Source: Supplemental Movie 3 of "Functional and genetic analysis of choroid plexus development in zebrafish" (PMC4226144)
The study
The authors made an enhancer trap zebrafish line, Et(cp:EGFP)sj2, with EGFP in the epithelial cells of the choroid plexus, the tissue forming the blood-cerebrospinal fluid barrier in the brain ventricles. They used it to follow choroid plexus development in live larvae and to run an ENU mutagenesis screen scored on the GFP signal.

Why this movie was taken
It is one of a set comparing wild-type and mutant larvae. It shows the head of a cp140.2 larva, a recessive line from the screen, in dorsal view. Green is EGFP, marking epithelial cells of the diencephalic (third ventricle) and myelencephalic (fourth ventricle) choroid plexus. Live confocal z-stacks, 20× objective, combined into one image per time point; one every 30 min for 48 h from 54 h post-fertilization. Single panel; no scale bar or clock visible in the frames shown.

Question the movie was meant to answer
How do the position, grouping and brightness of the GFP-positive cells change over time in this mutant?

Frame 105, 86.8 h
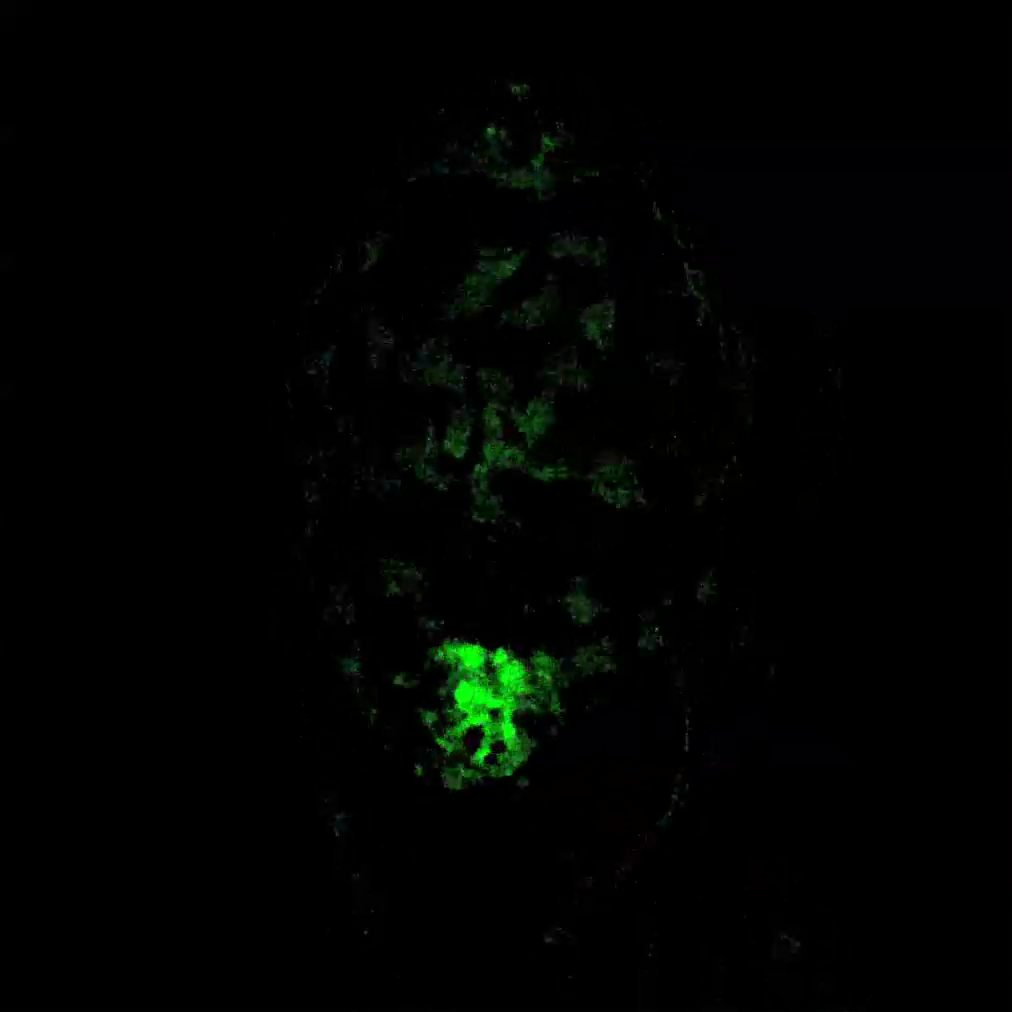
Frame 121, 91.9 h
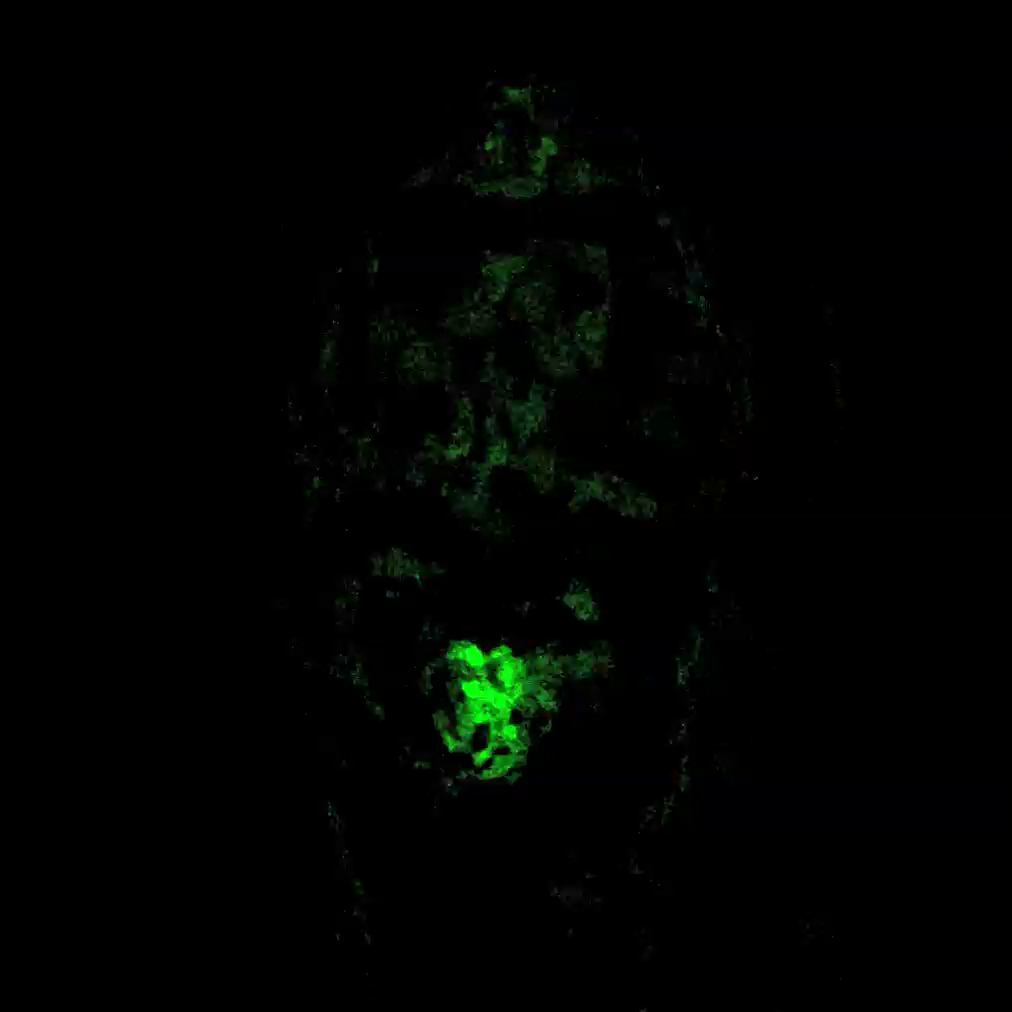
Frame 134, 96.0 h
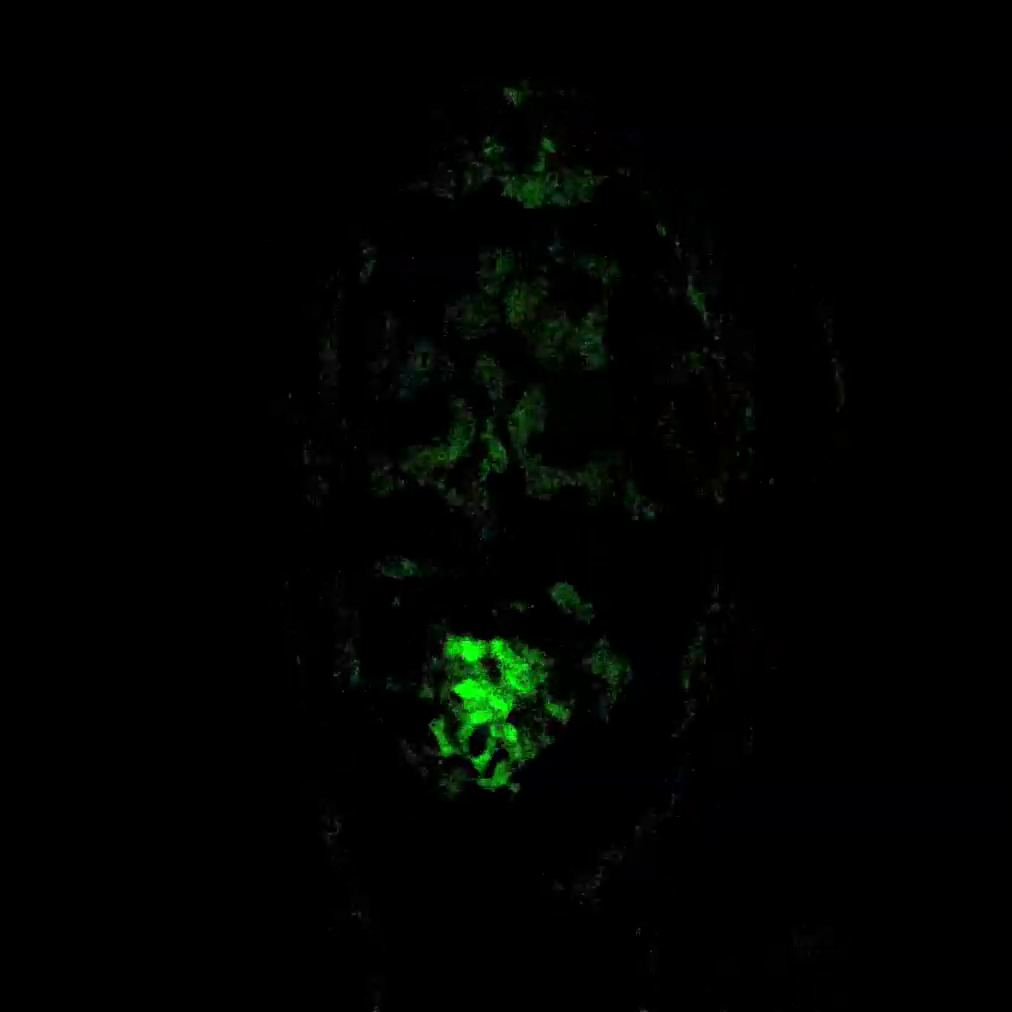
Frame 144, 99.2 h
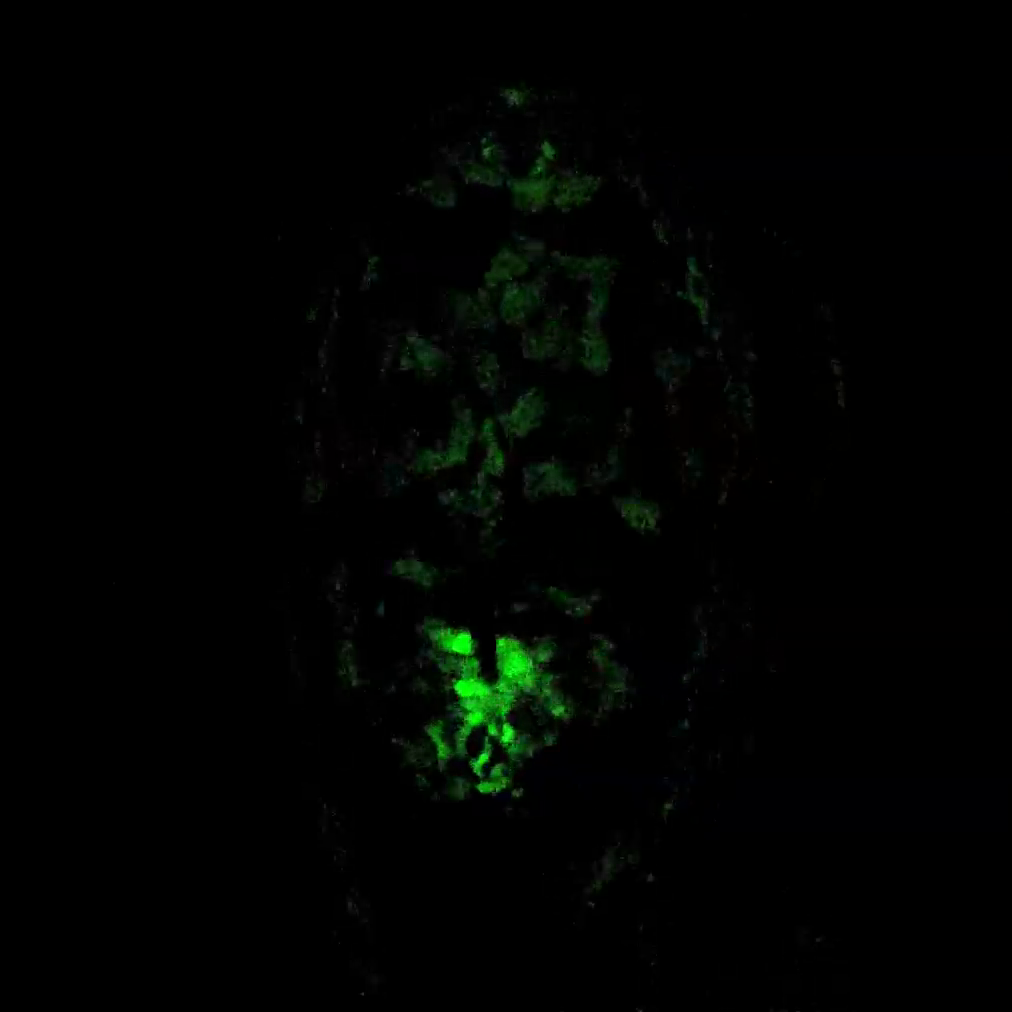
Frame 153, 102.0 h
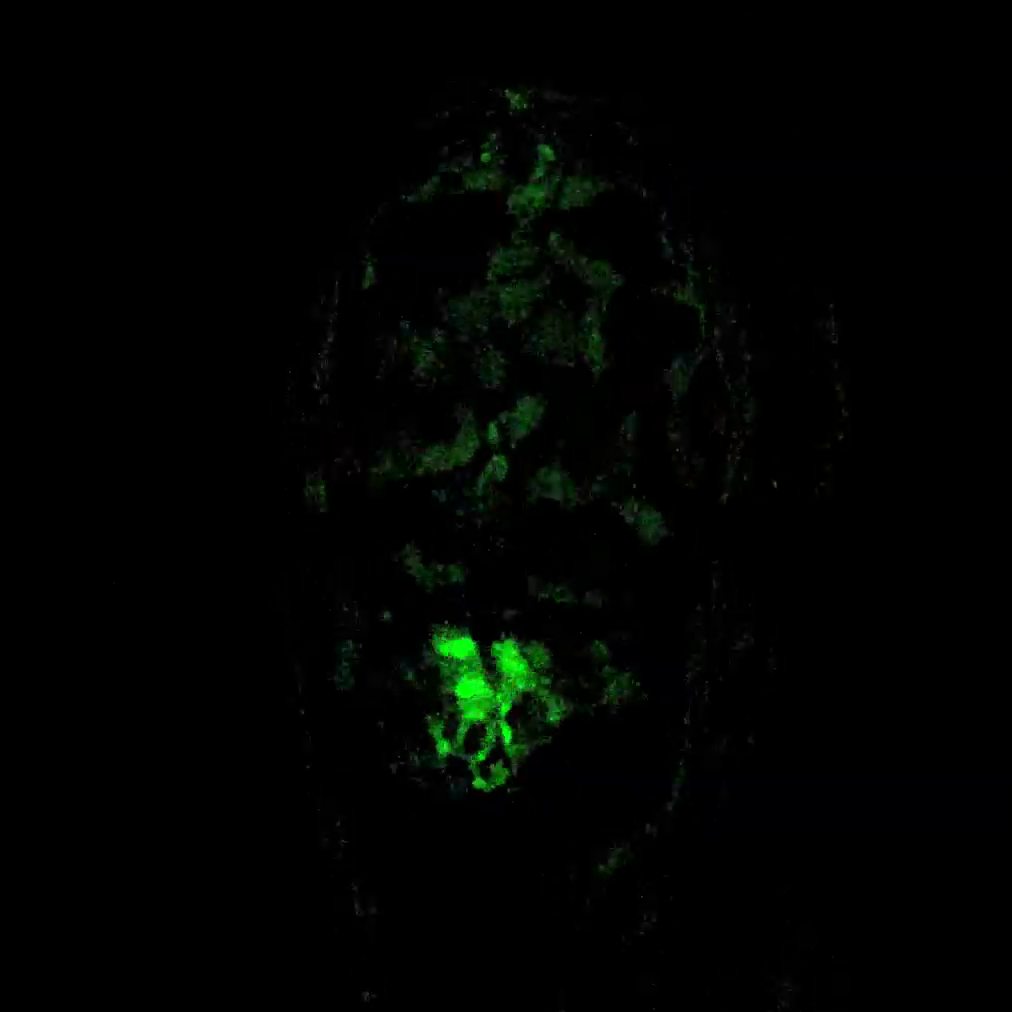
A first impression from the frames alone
A weak midline patch appears a day or more after the wild-type forebrain cluster is distinct. Seen: a faint transverse band strengthens from about 89.5 h, thickens by 96 h and remains weak to 102 h. According to the notes, the wild-type movie has a distinct cluster by about 65 h. Inference: the larva may have a delayed, small, deep or weakly reporting diencephalic plexus while its hindbrain plexus expresses strongly, which would point to region-specific control. The broad sideways extensions also fit background tissue uncovered between pigment cells.

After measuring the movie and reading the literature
Late midline band is probably not choroid plexus
In one mutant fish larva, a faint forebrain band that appears late lies behind the place where the forebrain choroid plexus should form, so it is probably other tissue coming into view, although no marker was available to prove what it is.

What could not be tested comes first: there is no plexus or pineal marker, no depth or bright-field data and no second cp140.2 larva. The band's identity and the cause of its rise are therefore inferred.

The zebrafish forebrain choroid plexus should be a compact midline cluster just in front of the pineal organ. The first reader saw a weak transverse band strengthen late in one cp140.2 larva and asked whether it was that plexus arriving a day late.

The band exists. Its mean brightness rises from 4.8 at frame 90 to 17.2 at frame 134 and then levels off, while midbrain background stays flat; a box following the head also rises. A thin line is already visible by about 79-86 h, and growth is uneven.

Its position argues against plexus. Other forebrain signals lie in front of it: a spot pair from the first frame and a tip spot clear from about 65-68 h. In cp79.6, one of five other movies, a bright cap, a pair and a weak line occur in the same order. Cap-to-line distance at frame 128 is 91 pixels there and 92 here, and that line coexists with a saturated cap. Wild type has a compact wedge in front of a ring and only a faint arc behind; the other three movies show no separable line. The paper places the plexus anterior to the pineal, and another enhancer trap labels the pineal itself.

Several measurements go against this reading. The band's core is brighter than midbrain patches, spacing in cp79.6 is 102 pixels at frame 60, its line brightness is unsteady, and PTU treatment weakens the idea of tissue uncovered between pigment cells. I put background or boundary tissue at about 70%, another weakly labelled structure at 18% and late plexus at 12%.

A separate point survives. The tip spot covers at most 36 bright pixels in 14 sampled frames, at most 0.004 of hindbrain area, against 0.18 in wild type and 0.05-0.09 in three other mutants late on. But the result depends on threshold, cp9.6 also scored zero until frame 72, and this is one larva.

The paper already classes cp140.2 as reduced in GFP and possibly delayed, and Figure 7E' shows no clear forebrain cluster. It does not describe the band. Only the one-larva time course is new.

Verdict: a real signal, probably misassigned. It is not evidence of a delayed plexus.

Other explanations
(a) Delayed diencephalic plexus in the band: about 12%. For: midline, brighter core than midbrain patches. Against: behind the pair, broad rather than compact, and the line coexists with a bright plexus in 1 of 5 other movies. (b) New weak GFP in another structure (epithalamic roof, vessel, skin): about 18%; fits the bright core, cells unidentified. (c) Drift or duplicate frames as sole cause: largely excluded, since a following box also rises over about 40 frames. Separate matter, a weak forebrain plexus: the tip spot covers 0-36 px >60 in 14 sampled frames, against 7,877-9,040 hindbrain px at frames 85-153 (ratio at most 0.004), compared with 0.18 in wild type, 0.094 in cp79.6 and 0.0475 in cp9.6 at frame 153, and 0.066 in cp151.2 at frame 128. Caveats: the tip peaks at 45-73 late on, so the count hangs on the threshold of 60; cp9.6 has a higher background and also scored 0 until frame 72. Real deficit and masking by pigment, depth or tilt cannot be separated in one larva.

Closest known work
Nearest: PMC4226144 (source, opened): cp140.2 is a reduced-GFP line with suggested delay and Fig 7E' shows no obvious forebrain cluster. Left as new: only the time course in one larva (a tip spot from about 65-68 h that stays tiny) and the position of the band. PMC2528000 (passages opened): Et-Mn16 labels both plexuses; Notch loss expands the hindbrain one; no late forebrain patch in passages read. PMC2525818 (passages opened): hindbrain plexus in Notch and Hedgehog mutants; the forebrain plexus only labelled in passages read. PMC5770639 (passages opened): another enhancer trap expresses GFP in the pineal at 96 hpf, so midline forebrain GFP need not be plexus; different line. PMC8786916 and PMC5797387: search results only. Five searches gave no closer case.

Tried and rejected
Absolute GFP between movies: rejected, as gain and projection may differ (midbrain median 1-6 here, 22-33 in wild type); within-larva area ratios used instead, because the hindbrain saturates. The ratio does find a visible plexus in wild type, cp79.6 and cp151.2, and the late one in cp9.6. Onset timing by single steps: limited by near-duplicate frames. Whole forebrain box mixed pair and tip, replaced by a check. Fixed row search for the line hit box edges in both movies at some frames, so only peak positions and pictures are relied on. Video1 too bright. Video7 not opened (limit). First script failed on an import. Not run: scale calibration between movies and a direct test of masking.

